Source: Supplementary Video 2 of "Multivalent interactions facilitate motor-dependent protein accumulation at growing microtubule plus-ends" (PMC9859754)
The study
The authors reconstitute the fission yeast microtubule plus-end tracking system from purified proteins: Mal3 (EB homologue), Tea2 (kinesin-7 motor) and Tip1 (CLIP-170 homologue). They test how these proteins behave on microtubules with and without a crowding agent.

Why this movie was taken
It shows all three proteins with dynamic microtubules under crowding conditions (5% PEG-35k; typical concentrations 200 nM Mal3, 20 nM Tea2, 150 nM Tip1:GFP). No cells are present. Microtubules grow from GMPCPP-stabilised seeds anchored to the coverslip, imaged by fluorescence microscopy (TIRF in the methods). Per the methods, seeds carry HyLite 647, tubulin is rhodamine-labelled and Tip1 carries GFP. The colour key is not stated; probably yellow is seeds, magenta is tubulin and cyan is Tip1:GFP. Single panel, 481 frames; the printed clock (min:s) runs from 00:00 to 11:12, so about 1.4 s per frame. Scale bar 5 µm.

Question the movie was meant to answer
Where does the end-tracking protein signal sit on the microtubules under crowding, and how does it behave over time, including when microtubules meet?

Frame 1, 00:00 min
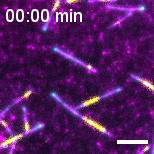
Purified tubulin is polymerising from stabilised GMPCPP seeds, and three fission yeast proteins are sorting themselves onto the growing ends without any cell to help. From other work, Mal3 recognises the young, GTP-like lattice behind a growing end, while Tea2 walks toward the plus end carrying Tip1, with Mal3 helping to load both onto the microtubule. Only Tip1 of the three is labelled, so Mal3 and Tea2 must be inferred. PEG crowds the proteins and probably strengthens weak contacts among them. The experiment asks whether they then gather into a cohesive body at the end, and what that body does when the microtubule grows, shrinks or meets another.

The system is already running: several seeds carry extensions of up to about 6 µm, and Tip1:GFP (assuming the likely colour key) is concentrated in a compact spot at the far end of the long ones, with a weaker signal along the lattice, consistent with motor-borne Tip1 in transit. Some seeds also bear a short opposite extension without a Tip1 spot, probably the slower minus end. Enrichment at one end therefore suggests polarity is being read. Some microtubules already touch or cross, but a single frame cannot show whether their ends are growing or what contact does.

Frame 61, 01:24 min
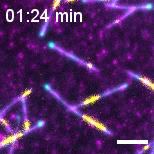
The plus ends are growing, and several are gathering Tip1 faster than they lose it. Four long extensions, each tipped by a Tip1 spot, advanced roughly 0.9 to 1.7 µm from their anchored seeds in 84 s, and each spot stayed at its moving end. This supports the polarity inferred earlier.

On the central microtubule, the spot became steadily brighter and rounder while the lattice signal stayed weak. Tea2 is probably delivering Tip1, with Mal3 and multivalent contacts retaining it at the end. That would fit a growing condensate, but brightness alone cannot prove one. At the lower left, a tip gained Tip1 while barely advancing, so accumulation does not simply follow growth rate. Another end elongated with only a faint spot, so a large Tip1 body is not required for growth, and the brightening elsewhere is not a uniform display change.

Also at the lower left, a short microtubule grew into its neighbour near the neighbour's seed by about 00:42 and has stayed in contact, without a clear lasting Tip1 spot at the junction.

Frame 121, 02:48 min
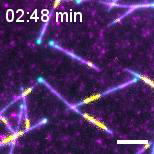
The central plus end has shrunk back and left its Tip1 body behind. After almost no growth, its tubulin began to recede at about 02:20 and by 02:48 ended roughly 0.9 µm short of the compact Tip1 body, which neither moved nor dispersed. A Tip1 signal set only by fresh GTP-like tubulin should have followed the end or faded. Contacts among the three proteins probably keep the body together, and it is probably stuck to the coverslip; in another movie of this study, bodies left by a moving seed also stay put as separate dots. In budding yeast a comparable +TIP body persists on shrinking ends (PMC9859758), which this one did not. By about 02:31 a second, weaker Tip1 spot marks the receding end, so Tea2 is probably already loading it again.

Its neighbours kept growing. The end facing it and the one below added about 1.6 and 1.4 µm, carrying their spots along. The right-hand end that had grown with only a faint spot built a distinct one from about 02:05, although slightly sharper focus may exaggerate this. By 02:48 it has reached the neighbouring microtubule beside its seed, with Tip1 at the contact. At the lower left, the short microtubule held at its neighbour's seed since 00:42 has grown past it, with weak Tip1 at its end.

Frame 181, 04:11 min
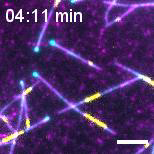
The central plus end grows back into the Tip1 body it had left behind, and the two bodies fuse. The end had withdrawn about 1.3 µm by 03:10 and paused there, while the Tip1 spot on it brightened without moving, probably loaded by Tea2. Tubulin advanced again from about 03:35, and by 03:57 only one large body remained on the regrown end. The last step took some 10 to 15 s. Rapid merging into one rounded body fits liquid-like cohesion, though two overlapping spots at this resolution could look similar.

The facing end and the one below carried their spots about 1.6 and 1.2 µm further. Two ends lacking Tip1 spots grew at least as far, one crossing straight over its neighbour. Growth rate therefore does not support my earlier "slower minus end" reading, although missing Tip1 still fits minus ends.

At the lower left, a Tip1-bearing end grew up to the short microtubule beside the neighbour's seed. Its spot faded there from about 03:55, and by 04:05 the Tip1 on the short microtubule's stalled tip had stretched and that tip was growing again. A handover is likely, but the seed's own light hides the passage. At the right-hand contact, Tip1 overlaps the neighbour's seed, so transfer is possible but unproven. At the upper right, a microtubule with a weak Tip1 spot has grown into another near its end and bowed, suggesting that the contact restrains it.

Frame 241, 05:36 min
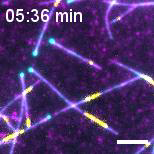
The plus ends keep their Tip1 while growing at very different rates. The central end added only about 0.3 µm in 84 s, yet its Tip1 body stayed bright and round, so the merged material neither disperses nor speeds growth. The facing end slowed to about 0.8 µm and the one below it added about 1 µm. The short lower-left microtubule, now well past its neighbour's seed, added about 1.3 µm while its spot brightened by roughly a third, as expected if Tip1 was handed to it at the junction. Tea2 delivery and protein cohesion probably sustain these bodies, with Mal3 tying them to the lattice.

Nearby, another Tip1-bearing end barely moved, and a Tip1-free extension grew toward it until they nearly touch. If the bare end is a minus end, the two microtubules meet head to tail with the same polarity.

At the upper right, the bowed microtubule's end slipped past its neighbour's extension by about 04:38. That extension then drew back, leaving a gap at about 04:50, and regrew to touch it by about 05:05. Release therefore preceded the neighbour's brief shortening, and growth pressure or bending probably freed the end. No large Tip1-capped end visibly shrank here.

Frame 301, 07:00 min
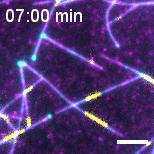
Two Tip1 bodies on separate microtubules have met and are becoming one. The left-hand plus end grew about 1.7 µm and the end beside it about 1.3 µm. Their spots touched by about 06:28, were still two-lobed at 06:46, and at 07:00 form one elongated body capping both ends. Contacts among Mal3, Tea2 and Tip1 probably bridge the tips. Fusion would fit a cohesive condensate, but at this resolution two overlapping spots could look the same, and lasting joint movement would be the better test.

The central plus end resumed growth, adding about 1.6 µm with its large Tip1 body intact, so its earlier retreat and slow phase were both reversible, and this time the body moves with the end. That body has just reached the side of the facing microtubule, which still carries Tip1 at its own end; no clear transfer is visible yet.

The bowed upper-right microtubule grew about 2 µm, and the faint Tip1 at its end became a clear spot. A plus end can therefore run for minutes with very little Tip1 before it loads, so a nearly bare end is not necessarily a minus end.

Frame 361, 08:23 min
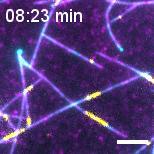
The Tip1 bodies are being handed from microtubule to microtubule and carried toward the new plus end. The central tip's body stretched onto the side of the facing microtubule by 07:14, left its own end completely, and ran as a streak into the facing tip's spot by 07:41, covering about 3.8 µm at roughly 8 µm/min, far faster than growth. That fits Tea2 motors within the body gripping the new lattice and walking. The merged body then reached the next microtubule by about 07:55 and by 08:23 is streaming along it toward the shared cap. The stretching and rounding suggest a deformable, cohesive material.

That cap has advanced about 1.8 µm along the left-hand microtubule's line, at the pace that microtubule already had. The second microtubule has bent in beneath it, which fits bridging, but the left-hand end alone could be carrying the cap.

At the lower left, the Tip1 spot passed onto the bare-ended neighbour by 08:09 and spread away from that end at about 7 µm/min, toward that microtubule's seed and far end. This supports the bare end's minus-end identity and a head-to-tail meeting of like polarity.

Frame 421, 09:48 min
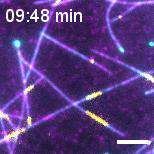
The cap has absorbed the incoming Tip1 and rounded up, so the body is gathering material rather than simply riding the ends. The streak left the adjoining lattice by about 08:52, and by 09:06 the cap was a single large sphere. Tea2 probably pulled the material in and cohesion rounded it, as a liquid-like body would. The cap then kept advancing, about 1.4 µm in all, but only one microtubule now reaches it. Tubulin signal falls from a double to a single level about 1.3 µm behind the cap by 09:48, so the second end has stopped short, without a Tip1 body of its own. Bridging, if it occurred, did not keep the two ends moving together.

The facing microtubule, stripped of its large Tip1 body, started growing again. From about 08:52 it crossed its neighbour and added roughly 2.5 µm with only weak Tip1 at its end, reaching the left-hand microtubule by 09:48. Most of that appeared within about 30 s, several times its earlier pace, although an end tilted out of the illuminated layer could also have come into view. Losing the body therefore did not destabilise that end. The central end remains against its side, and faint Tip1 streaks running along the lattice beyond the junction suggest continued transfer.

The right-hand end, unresolved earlier, has now crossed its neighbour's seed.

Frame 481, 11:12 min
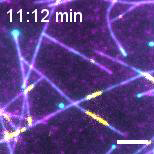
The large Tip1 body keeps travelling outward on the left-hand microtubule alone. The cap advanced about 1.8 µm and stayed round, at the same pace as before. The second microtubule, already lagging, lost about another 1 µm from about 10:30 and now stops at the first one's side, about 4 µm behind the cap, without a Tip1 body. An end that has given up its material can therefore shorten while the material stays with the end that is growing, although one case cannot show that losing Tip1 caused the shortening.

The facing microtubule, now across its left-hand neighbour, grew about 0.7 µm further. From about 10:58 its end shows a distinct small Tip1 spot, and faint streaks keep moving along its lattice toward it, so it is reloading after giving its body away, probably through Tea2 delivery. A Tip1-bearing end that has entered from the field's edge advanced about 1.2 µm; the bowed microtubule added only about 0.4 µm.

At about 10:20 a compact Tip1 body appears, from one frame to the next, just off a lattice and then does not move. It is probably a droplet or aggregate settling from solution, because nothing led to it along a microtubule; without motor contact it would have no track to follow.

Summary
Purified Mal3, Tea2 and Tip1 gather at one end of growing microtubules without any cell. From other work, Mal3 recognises the young lattice and Tea2 walks Tip1 to the plus end; only Tip1 (assuming the likely colour key) is seen here. By 00:00 weak spots already marked several tips, and they brightened into compact bodies that moved with growing ends. One end broke this pattern: from about 02:20 the central microtubule shrank by up to 1.3 µm, its Tip1 body stayed where it was, and a second spot formed on the retracted end. The end regrew and the two bodies fused by 03:57.

Encounters then redistributed the material. A first handover at the lower left is likely at about 03:55–04:05. Two caps met at about 06:28 and became one. From 07:14 to 07:41 the central body left its own end and streamed about 3.8 µm along the facing microtubule, and it continued along a third into the joint cap, which was one large sphere by 09:06. Tea2 walking and cohesion among the proteins probably drove this. By 09:48 only one microtubule reached the cap, and the other later shortened. By 11:12 one donor end had reloaded a small spot.

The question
Tip1 sits mainly at one end of each microtubule, probably the plus end, with weaker signal along the lattice. It follows growth and accumulates, but stayed behind when the one clearly shrinking capped end withdrew. On contact it fuses (06:28–07:00), transfers to another microtubule (07:14–08:23) and rounds up (by 09:06). Joining of microtubule tips was at most temporary.

The movie answers location and behaviour clearly, and mechanism only partly. Stretching, merging and rounding fit a liquid-like body, but fluorescence recovery would be needed to show that molecules exchange inside it. Mal3 and Tea2 are unlabelled, and without a PEG-free comparison the effect of crowding cannot be judged.

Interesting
1. The central Tip1 body outlasted the loss of tubulin beneath it for about 90 s (02:20–03:57) and was then reclaimed by the regrowing end. Cohesion may hold the body together without fresh lattice, and sticking to the glass may hold it in place; in budding yeast a comparable +TIP body stays on shrinking ends (PMC9859758). The retreat is fairly sure, the cause of the retention is not. Test: label Mal3, use a better-passivated surface, and ask whether bodies then follow shrinking ends.

2. The facing microtubule gave up its large body yet grew about 2.5 µm by 09:48, faster than before, and reloaded by about 10:58. By contrast, the second microtubule at the joint cap lost its body and later shortened. A large body may thus be neither needed for growth nor sufficient to explain stability. Moderately sure, from two cases that differ. Test: ablate or bleach caps and measure growth rate and catastrophe frequency against cap size.

3. At the lower left, a Tip1-bearing end met a bare, probably minus, end; by 08:09 Tip1 had passed onto that microtubule and moved away from the contact at about 7 µm/min. Such bodies might carry cargo across successive like-polarity microtubules. The transfer is sure, the polarity less so. Test: use polarity-marked seeds and vary the contact angle.

